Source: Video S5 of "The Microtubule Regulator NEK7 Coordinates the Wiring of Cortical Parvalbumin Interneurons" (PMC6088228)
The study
The authors ask whether the kinase NEK7 has a role in the development of mouse cortical interneurons, by knocking it down with a short hairpin RNA (shRNA) and following axons in culture and in the brain.

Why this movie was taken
It belongs to a set comparing living axons under different conditions. Primary cortical cultures from Nkx2-1Cre mouse embryos were transfected at 4 days in vitro with a Cre-dependent plasmid carrying Nek7 shRNA and mCherry, and filmed at 7 days. Grey is mCherry, which fills the transfected axon and its growth cone. The red line is drawn by the authors to track the angle of the axon. Single panel; confocal Z projections, 20x objective, stacks every 2.5 min, recordings of 1 h in total; this file has 19 frames. No clock or scale bar is visible in the frames seen.

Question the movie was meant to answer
How do the axon tip and growth cone move, and does their direction change over time?

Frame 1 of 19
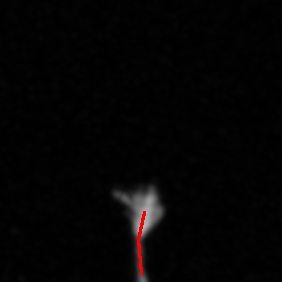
The axon of a cortical interneuron ends here in a growth cone, the motile tip that explores the substrate and sets the direction of growth. In growth cones generally, actin polymerises at the leading edge into filopodia and lamellipodia and flows rearward, and adhesions convert that flow into traction. Microtubules arriving from the shaft enter the central domain, and those that persist on one side help stabilise a turn and consolidate new axon behind it. NEK7 is a kinase known from dividing cells for its role in spindle microtubules, so depleting it in a postmitotic neuron probes whether it also governs the microtubules that keep an axon on course. The likely condition is Nek7 knockdown, although file order alone supports that. mCherry fills the cytoplasm, so it reports shape and volume, not the cytoskeleton itself.

At the start the growth cone is spread and apparently exploring: it broadens abruptly from a thin shaft into a fan with several short, blunt projections at its front, and one longer finger, probably a filopodium or a narrow bundle of them, reaches out to one flank. The authors' line bends only slightly at the neck, away from that finger, so the cone still points nearly along its axon. A single frame cannot show whether it is advancing.

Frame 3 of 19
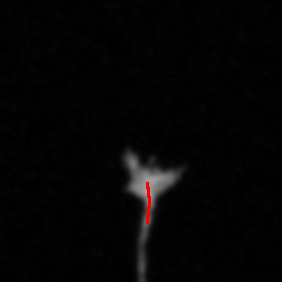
The growth cone is advancing while its leading edge keeps re-sorting, which settles the question left open at the start. In about 5 minutes its neck moves forward by about three-fifths of a cone length, nearly all in the first half, and a thin shaft now occupies the ground the rear of the cone covered. That fits consolidation, in which the rear of the cone narrows around microtubules, though mCherry cannot show them.

The front has meanwhile split its effort. The fan first widens into a ragged sheet with spikes on both sides, then resolves into two diverging arms with a shallow hollow between them. Protrusion probably persists at two sites, each pulling on its own adhesions, with neither yet dominant. A faint side process at the neck appears and is gone by the next frame, as expected of a filopodium that fails to adhere.

The heading swings to the opposite side, then nearly straightens, so this is wavering rather than a committed turn.

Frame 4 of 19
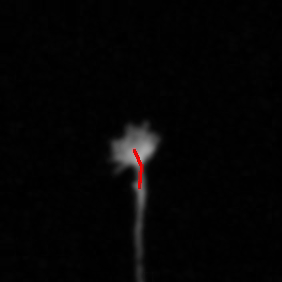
The growth cone resolves its split in favour of one arm and steers that way. Over about 2.5 minutes the arm on the opposite flank withdraws completely, while the ground around the other arm becomes the middle of a new, rounded fan edged with short spikes. Protrusion has filled the hollow between the arms, probably as branched actin spreading between filopodia, and the losing arm probably detached.

The neck advances by more than half a cone length, again leaving thin shaft behind. The newest stretch of shaft shifts toward the winning side and straightens, suggesting that the cone is pulling on it. A small bump on the shaft and a thin process trailing from the cone's rear on that side may be remnants of the old margin not yet retracted.

The tracked heading now bends clearly, by roughly 30 degrees. The thickest cytoplasm still lies on the far side of this bend, so the turn may not yet be consolidated.

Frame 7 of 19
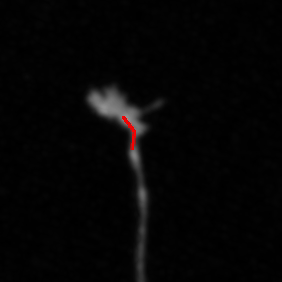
The growth cone contracts, re-expands and turns again, so the turn at frame 4 did not hold, as its unconsolidated look suggested. Within about 2.5 minutes the fan pulls in to a compact, brighter spindle. mCherry is a filler, so this is probably cytoplasm thickening as the margin withdraws, perhaps through actomyosin contraction. The neck hardly advances and the heading swings back, while faint filopodia keep probing ahead and on the far flank, so the collapse is only partial.

The cone then spreads into two lobes, a smooth one on the earlier turning side and a spiky one ahead. It next surges obliquely forward, and the heading ends bent about 45 degrees. The neck moves forward by roughly 0.4 of a cone length in each of these two steps, so the axon gains ground while its heading is swinging. The smooth lobe's ground is vacated, so it either moved forward or was replaced by new protrusion. A stub and a long thin process lie on the opposite flank.

The shaft swelling stays put while new shaft forms ahead of it, so the axon is truly lengthening.

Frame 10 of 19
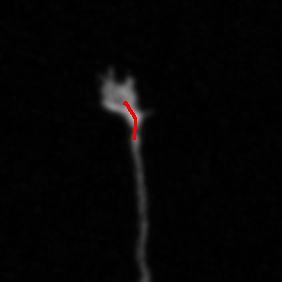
The growth cone loses its turn and then regains it, so its steering signal is unstable, although protrusion keeps returning to one flank. Within about 2.5 minutes the oblique fan thins to a forked spray of fingers, probably as lamellipodial actin withdraws from between its filopodia. Meanwhile the opposite flank, where the stub and thin process persisted, spreads into a lobed sheet. The tracked heading crosses the axon's line to roughly 20 degrees on that side, and the cone's base slips back.

That sheet is gone by the next time point, and the cone narrows into a thick oblique stream where the fingers reached. Those fingers may have kept the adhesions, or microtubules, needed to recover this direction. It then broadens into a fan with two main spikes, bent about 40 degrees, leaving a faint remnant on the losing flank.

The neck nets only about a fifth of a cone length. It falls back as the heading crosses and moves forward as the heading returns, so changing sides does not in itself stop advance here. The shaft swellings have smoothed out, so they were probably transient accumulations of cytoplasm.

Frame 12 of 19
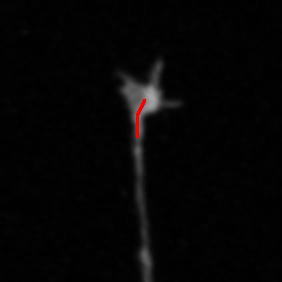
The growth cone abandons the recovered turn and steers to the opposite flank, so the side favoured at frame 10 did not hold. Within about 2.5 minutes the fan loses most of its sheet and becomes three prongs: a thick central finger along the axon's line and a long process on each side. The heading straightens. The flank process, now long with a swollen tip, probably grew from the faint remnant I called losing, so that remnant may have kept an adhesion.

By the next time point a rounded, bright lobe fills the ground at that process's base, bending the heading about 25 degrees. A thin, spiked sheet remains on the former turning side. Unlike at frame 4, the thickest cytoplasm now lies on the turning side, which may favour consolidation, although mCherry cannot show whether microtubules followed.

The neck gains little and the cone's mass does not move forward, so protrusion here redistributes the cone without lengthening the axon; balanced pull from opposed arms is one possible reason. A kink farther back in the shaft straightens, probably under tension, and a swelling forms there where a small side spike had briefly appeared.

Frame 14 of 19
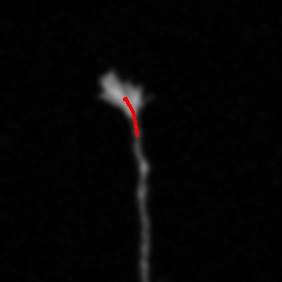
The growth cone drops its latest turn and swings back to the flank favoured at frame 10, so the placement of cytoplasm I thought might favour consolidation did not predict a lasting turn. Within about 2.5 minutes the bright lobe empties and the fan splits into a rounded lobe on the former turning side, a thin central finger and a forked arm opposite. The heading nearly straightens, as if pull were briefly balanced.

By the next time point the central finger has gone and the rounded lobe's side has become a thick, bright arm, while the opposite side is a shorter, spiked lobe. The heading now bends about 20 degrees from the shaft, which itself tilts that way. The thin sheet left there at frame 12 probably kept the adhesions that seeded this recovery.

The neck makes almost no net advance, so the stall seen since frame 10 continues while the cone keeps exploring. The shaft grows wavy and beaded, with a swelling at a new bend, perhaps because tension fell as the opposite adhesions let go.

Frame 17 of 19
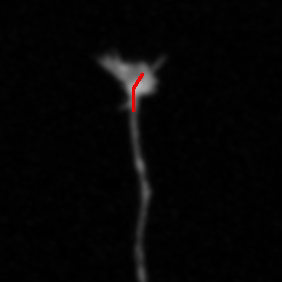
The growth cone ends its stall: it again loses its favoured turn and swings to the opposite flank, and this time it advances as it switches. First it divides along its length: a forked distal arm reaches along the old turning side, joined by a narrow waist to a sheet that has sprouted around the neck. The arm then empties to thin filopodia and a small side lobe while cytoplasm gathers in a compact, bright body, probably through contraction and failed distal adhesion. In the last 2.5 minutes the neck gains about half a cone length and a rounded, bright lobe bends the heading about 30 degrees. The old side, nearly emptied one time point earlier, refills into a broad, frayed arm at the same time, so two sites compete again and the contest is unresolved.

The shaft, too, briefly sprouts a broad protrusion and small spikes well behind the cone, where a swelling already sat one time point before; all are gone by the next. This may be an actin-driven branch attempt that failed without microtubule support. A kink remains there, perhaps marking a lingering adhesion.

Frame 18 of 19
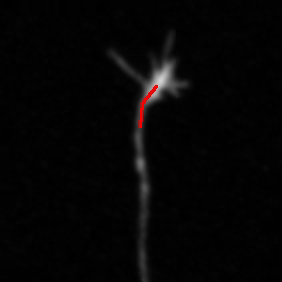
The growth cone resolves the contest left open at frame 17: it holds its new turn and nearly abandons the old side. Over about 2.5 minutes the broad arm there empties to one long, thin process, while cytoplasm gathers in a compact, bright body on the turning side. Lamellipodial actin has probably withdrawn, leaving a filopodium or retraction fibre that is still adherent. New filopodia fan out from the turning flank and a longer one points ahead, so exploration is now biased that way. The heading still bends about 30 degrees from the shaft, but earlier reversals leave consolidation uncertain.

The cone moves sideways rather than forward: its mass shifts toward the turning side by about half a cone length, with almost no net change along the axon. Its base sits only slightly farther back, so most of the ground gained at frame 17 is kept, and the swelling in the shaft behind stays put. The kink farther back also straightens, so any adhesion there probably let go.

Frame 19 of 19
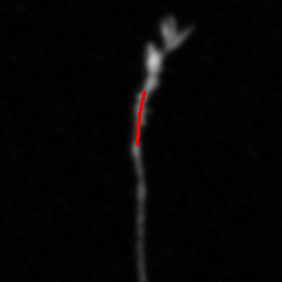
The growth cone drops its sharp bend and stretches forward, so the turn at frame 18 is only partly kept. Within about 2.5 minutes the long process on the old side and the filopodia on the turning flank are gone, and the compact body shifts partway back toward the axon's line while moving forward by about 0.4 of a cone length. The cone becomes a chain: a swelling, a bright body, then a narrow waist leading to a forked distal lobe. That lobe lies where the longer filopodium pointed ahead, so this filopodium probably kept its adhesion and filled with new protrusion.

Behind the chain, the ground of the fan's rear has thinned to a ragged stalk, still two to three times as bright as the shaft and edged with small spikes. That could be new axon being consolidated, or simply a cone drawn out by pull at its tip; no sharp neck remains to decide it. The nearer shaft swelling also moves forward while the rear one stays, which fits stretch or forward flow of cytoplasm.

The tracked heading bends only about 10 degrees, but the line sits behind the chain, whose tip leans farther to the turning side, so it understates the bias. A similar divided cone failed at frame 15, so this advance may not last.

Across the movie, protrusion is vigorous but direction rarely holds. That could fit poor microtubule stabilisation after NEK7 loss, but testing it needs many control axons and a microtubule marker.

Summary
A growth cone steers an axon by protruding actin-rich sheets and filopodia, adhering and pulling; microtubules then normally stabilise the chosen side. This cone, probably from a Nek7-depleted interneuron, protruded and advanced but rarely kept a heading. At 2.5 min per frame, the file spans about 45 min.

From 0 to 7.5 min it advanced by about one cone length, leaving thin new shaft, while two competing arms resolved into a turn of about 30 degrees. It contracted, then surged again and bent about 45 degrees to the same flank by 15 min. It briefly crossed over, recovered by 22.5 min, then reversed by 27.5 min. It swung back by 32.5 min, reversed again by 40 min and held that turn at 42.5 min. By 45 min it had nearly straightened, with a forked distal lobe ahead. Advance came in bursts: after about 22.5 min it stalled for some 15 min, then resumed, gaining more than half a cone length by the end. Swings of heading occurred in both fast and stalled phases, so switching sides did not consistently slow it. mCherry shows shape only, so cytoskeletal causes remain inferred.

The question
This movie answers the descriptive question clearly for one axon. The cone alternately spreads, splits into arms, contracts and re-extends, and its direction changes repeatedly. Frames 1 and 4 show rapid advance and the first clear turn. Frames 4, 7 and 10 favour one flank, with a brief crossing after frame 7; frame 12 favours the other, frame 14 the first again, and frames 17 and 18 the opposite. Frame 19 is nearly straight by the tracked line, although the tip leans.

Whether NEK7 loss causes this wavering is not answered by one axon. The authors report larger turning angles after knockdown, with similar growth speed and rescue by mouse Nek7. In the companion movie that is probably the control, the cone advances about as far, but the drawn line bends about 11 degrees on average, against about 22 here. In the probable rescue movie the line bends about as much as here, although the cone's mass stays closer to the axon's line. Single axons cannot separate condition from chance, and the conditions are assigned by file order. Other work makes a microtubule cause plausible: in dendrites NEK7 acts partly through the kinesin Eg5, which stabilises microtubules (PMC5997995).

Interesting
1. Thin remnants may seed later turns. The losing flank's remnant at frame 10 preceded the long process and turn at frames 11 and 12, and the forward filopodium at frame 18 preceded the distal lobe at frame 19. Others vanished without effect, such as the central finger at frame 13 and the long side process at frame 18. Retained adhesions could act as a short-lived memory. Moderate confidence in the sequence, low in the cause. Test: image paxillin and F-actin at shorter intervals.

2. Large turns leave little bend in the axon. By frame 19 the shaft runs only gently wavy near its original line, so opposing turns may cancel or tension may straighten the shaft. Fairly confident for this axon. Test: compare heading with final path across conditions, and label growing microtubule ends with EB3.

3. The shaft sprouted a broad protrusion and small spikes at frame 16, then lost them. This could be failed branching, or temporary adhesion. It need not reflect NEK7 loss, because the shaft in the probable control movie carries more spikes and keeps some of them for many minutes. Low confidence in the cause. Test: image actin and microtubules together, and count such events in many control axons.

